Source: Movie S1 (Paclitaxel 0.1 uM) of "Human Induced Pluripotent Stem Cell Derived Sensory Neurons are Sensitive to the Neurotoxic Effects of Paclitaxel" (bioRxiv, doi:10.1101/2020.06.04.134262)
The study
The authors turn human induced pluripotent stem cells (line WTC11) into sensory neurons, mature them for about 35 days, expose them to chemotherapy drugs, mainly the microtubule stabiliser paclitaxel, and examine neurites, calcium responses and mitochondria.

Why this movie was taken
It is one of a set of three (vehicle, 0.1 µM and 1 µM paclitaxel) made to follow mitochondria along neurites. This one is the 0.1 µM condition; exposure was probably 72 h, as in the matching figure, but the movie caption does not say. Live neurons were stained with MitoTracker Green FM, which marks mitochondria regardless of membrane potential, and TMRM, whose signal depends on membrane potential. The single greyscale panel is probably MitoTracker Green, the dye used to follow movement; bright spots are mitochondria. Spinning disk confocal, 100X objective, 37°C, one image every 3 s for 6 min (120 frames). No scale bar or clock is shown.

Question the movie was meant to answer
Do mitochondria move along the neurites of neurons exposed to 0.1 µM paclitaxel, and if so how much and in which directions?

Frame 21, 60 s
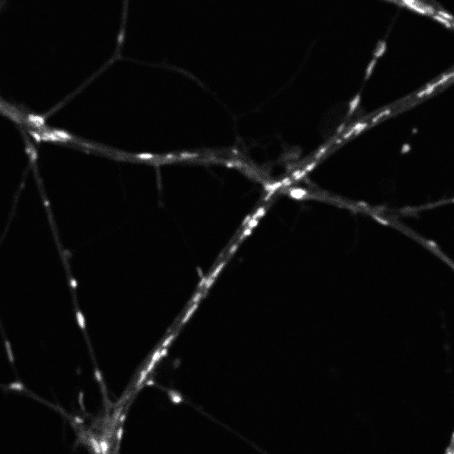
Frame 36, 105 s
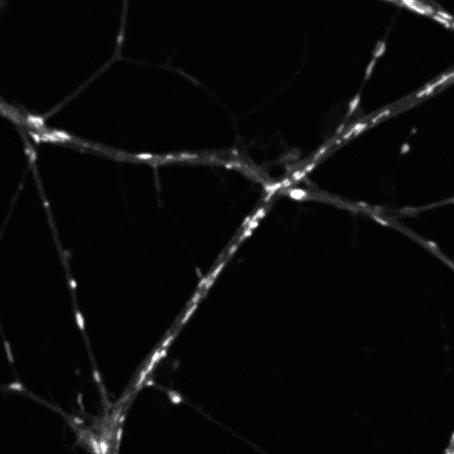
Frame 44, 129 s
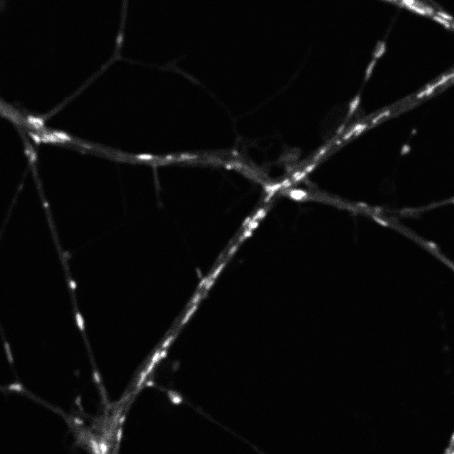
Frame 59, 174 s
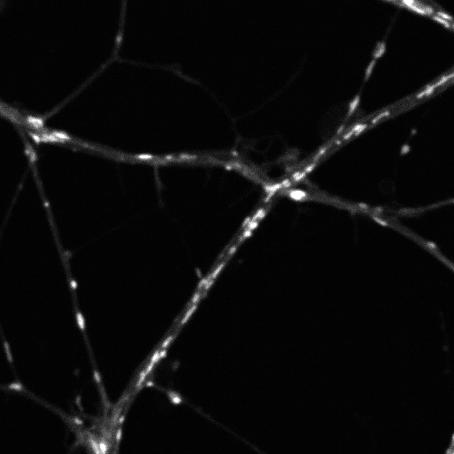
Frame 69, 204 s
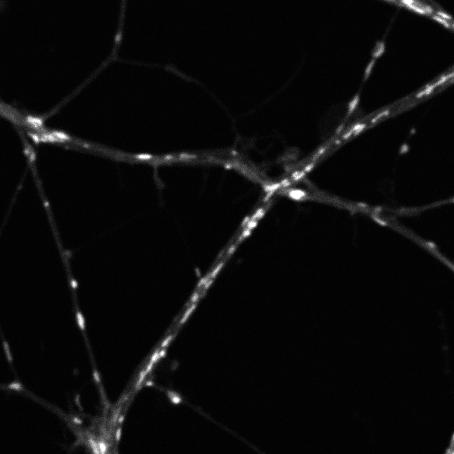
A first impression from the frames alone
Two dim organelles part and meet repeatedly while all brighter mitochondria stay parked. The notes record that one dim spot parts into two at about 57-60 s, closes by about 130 s, parts again at about 155 s, closes by about 195 s and parts a third time after 282 s, always within two to three organelle widths. Nearly every other labelled organelle keeps its place. Repeated return to the same site differs from both thermal jitter and ordinary axonal runs. It could be two small organelles tethered to a common point and pulled by opposing motors, repeated kiss-and-run fusion and fission, or bidirectional trapping on short or overlapping microtubules, which paclitaxel could favour. The signal is dim, so it may even be a non-mitochondrial organelle that takes up dye.

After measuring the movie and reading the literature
One small spot repeatedly becomes two and rejoins
In one paclitaxel-treated human sensory neurite where most bright mitochondria sit still, one small spot separated into two dim bodies three times and became one again twice in six minutes; whether the bodies touched or truly fused cannot be told, and such behaviour is already known for mitochondria.

What decides between contact and fusion, a content-mixing test, cannot be run on this movie, and one of my own measurements went against a simple two-body reading. The claim is therefore narrow: one pair, in one neurite, in one movie.

Most bright mitochondria here are parked: 83 of 85 bright tracks wander less than 6 px. One small spot right of the left-hand cluster became two dim bodies three times (57, 156 and 285 s) and one spot again twice (135 and 192 s), with an elongated stage at 258-276 s. The reader's times hold. The last gap is larger than described, up to 21 px, and a third dim body also moves nearby.

This is not optical. A parked mitochondrion in the same tract stays within 0.6 px, and its brightness and image sharpness follow the spot only weakly. The compact amplitude (about 50) is near the sum of the parts (43-55), although a window-flux check drifted and did not confirm conservation in the last split.

Do the two bodies keep their identity? In parted frames with a gap of at least 5 px the left is brighter in 57 of 57. At 258-276 s, however, the right part is brighter in 7 of 7, at gaps where injected synthetic pairs are read correctly in 31 of 32 cases. The right-hand share also drifts, 0.39 to 0.35. The bodies may have swapped sides, or material may have moved between them. I put contact without fusion at about 45% and true kiss-and-run at about 40%. The joins look abrupt, but calibration shows they need only about 4 px to 2 px in one frame, an ordinary step, so they support neither. No labelled bridge was found, though a thin one is possible.

Motors, tethers, short microtubules and paclitaxel as causes are untested. None of four sampled 1 uM neurites repeats it. In the vehicle movie whole mitochondria brighten and dim in place, perhaps because it shows TMRM (inference), so it is no fair control. Pixel size is unknown.

The source paper shows only stills and mean intensities (Figure 6) and describes overall movement. The nearest opened paper, PMC4705540, already reports axonal mitochondria joining and parting; PMC3359327 shows such sequences within a minute. What is left as new is one repeated case in a human paclitaxel-treated neurite: ordinary biology, clearly measured.

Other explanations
(1) True kiss-and-run fusion and fission of one pair, about 40%. For: the reversed asymmetry at 258-276 s and drifting share suggest redistribution; known in axons. Against: unequal division to the same side in 3 of 3 splits would need a preferred site; no mixing test. The one-frame joins favour neither. (2) One organelle stretching with a thin unlabelled bridge, about 8%. For: elongated stages; positions of the two parts correlate in splits 1 and 3 (r = 0.78, 0.47), and step correlation in split 1 is 0.56 when 75-81 s are included. Against: midpoint signal below baseline, gap to 21 px, step correlations 0.19, -0.34, -0.04 (none significant) in the cleaner windows. (3) Non-mitochondrial dyed organelles, about 6%: no marker, not testable. (4) Focus, bending or drift, about 1%: against by parked neighbours. (5) Third dim body triggers parting: beside the spot at 1 of 3 partings, about 8 px away at the second, gone by the third, so not required. (6) Paclitaxel cause, opposing motors, tether, short microtubules: all untested.

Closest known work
PMC4705540 (opened), the nearest: fusion, fission and combined fusion-and-fission in Drosophila larval axons, 27 of 35 events between a stationary and a moving mitochondrion, 0.05 events per stationary mitochondrion per minute, stated similar to mouse and rat axons. Same: neighbouring axonal mitochondria join and part. Differs: fly, untreated, bleaching test for fusion. Left as new: only that one pair does so repeatedly (3 partings, 2 rejoinings in 6 min) in a human stem-cell-derived neurite under paclitaxel. PMC3359327 (opened): fusion-fission and fission-fusion sequences at 15-60 s in HeLa and mouse fibroblasts; same sequence, other cells. PMC4798454 (opened, abstract): in cortical neurons only one in every 14th contact results in fusion. PMC4949221 (opened): vincristine lowers fission, fusion and motility in mouse DRG axons; other drug, rates rather than one pair. PMC2771091 (kiss-and-run): not available, known only as cited in PMC4705540.

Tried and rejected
Abrupt snapping as evidence of fusion or attraction (withdrawn: ordinary step size by calibration). Constant identity and size (not upheld: 0 of 7 frames in order at 258-276 s, share drift p = 0.009). Window flux as a sum test: fell from 1780 to 919 over the movie, steady between neighbouring stages until about 255 s but not in the last split; a bright neighbour and percentile background affect it; a simpler window fell only about 5%. It does not confirm conservation. Compact frames also preferred two Gaussians because of the bright flank at the left, so the model score alone was not used. Focus, bending, drift. Labelled bridge. Vehicle comparison and dim-track counts. Third body as trigger.

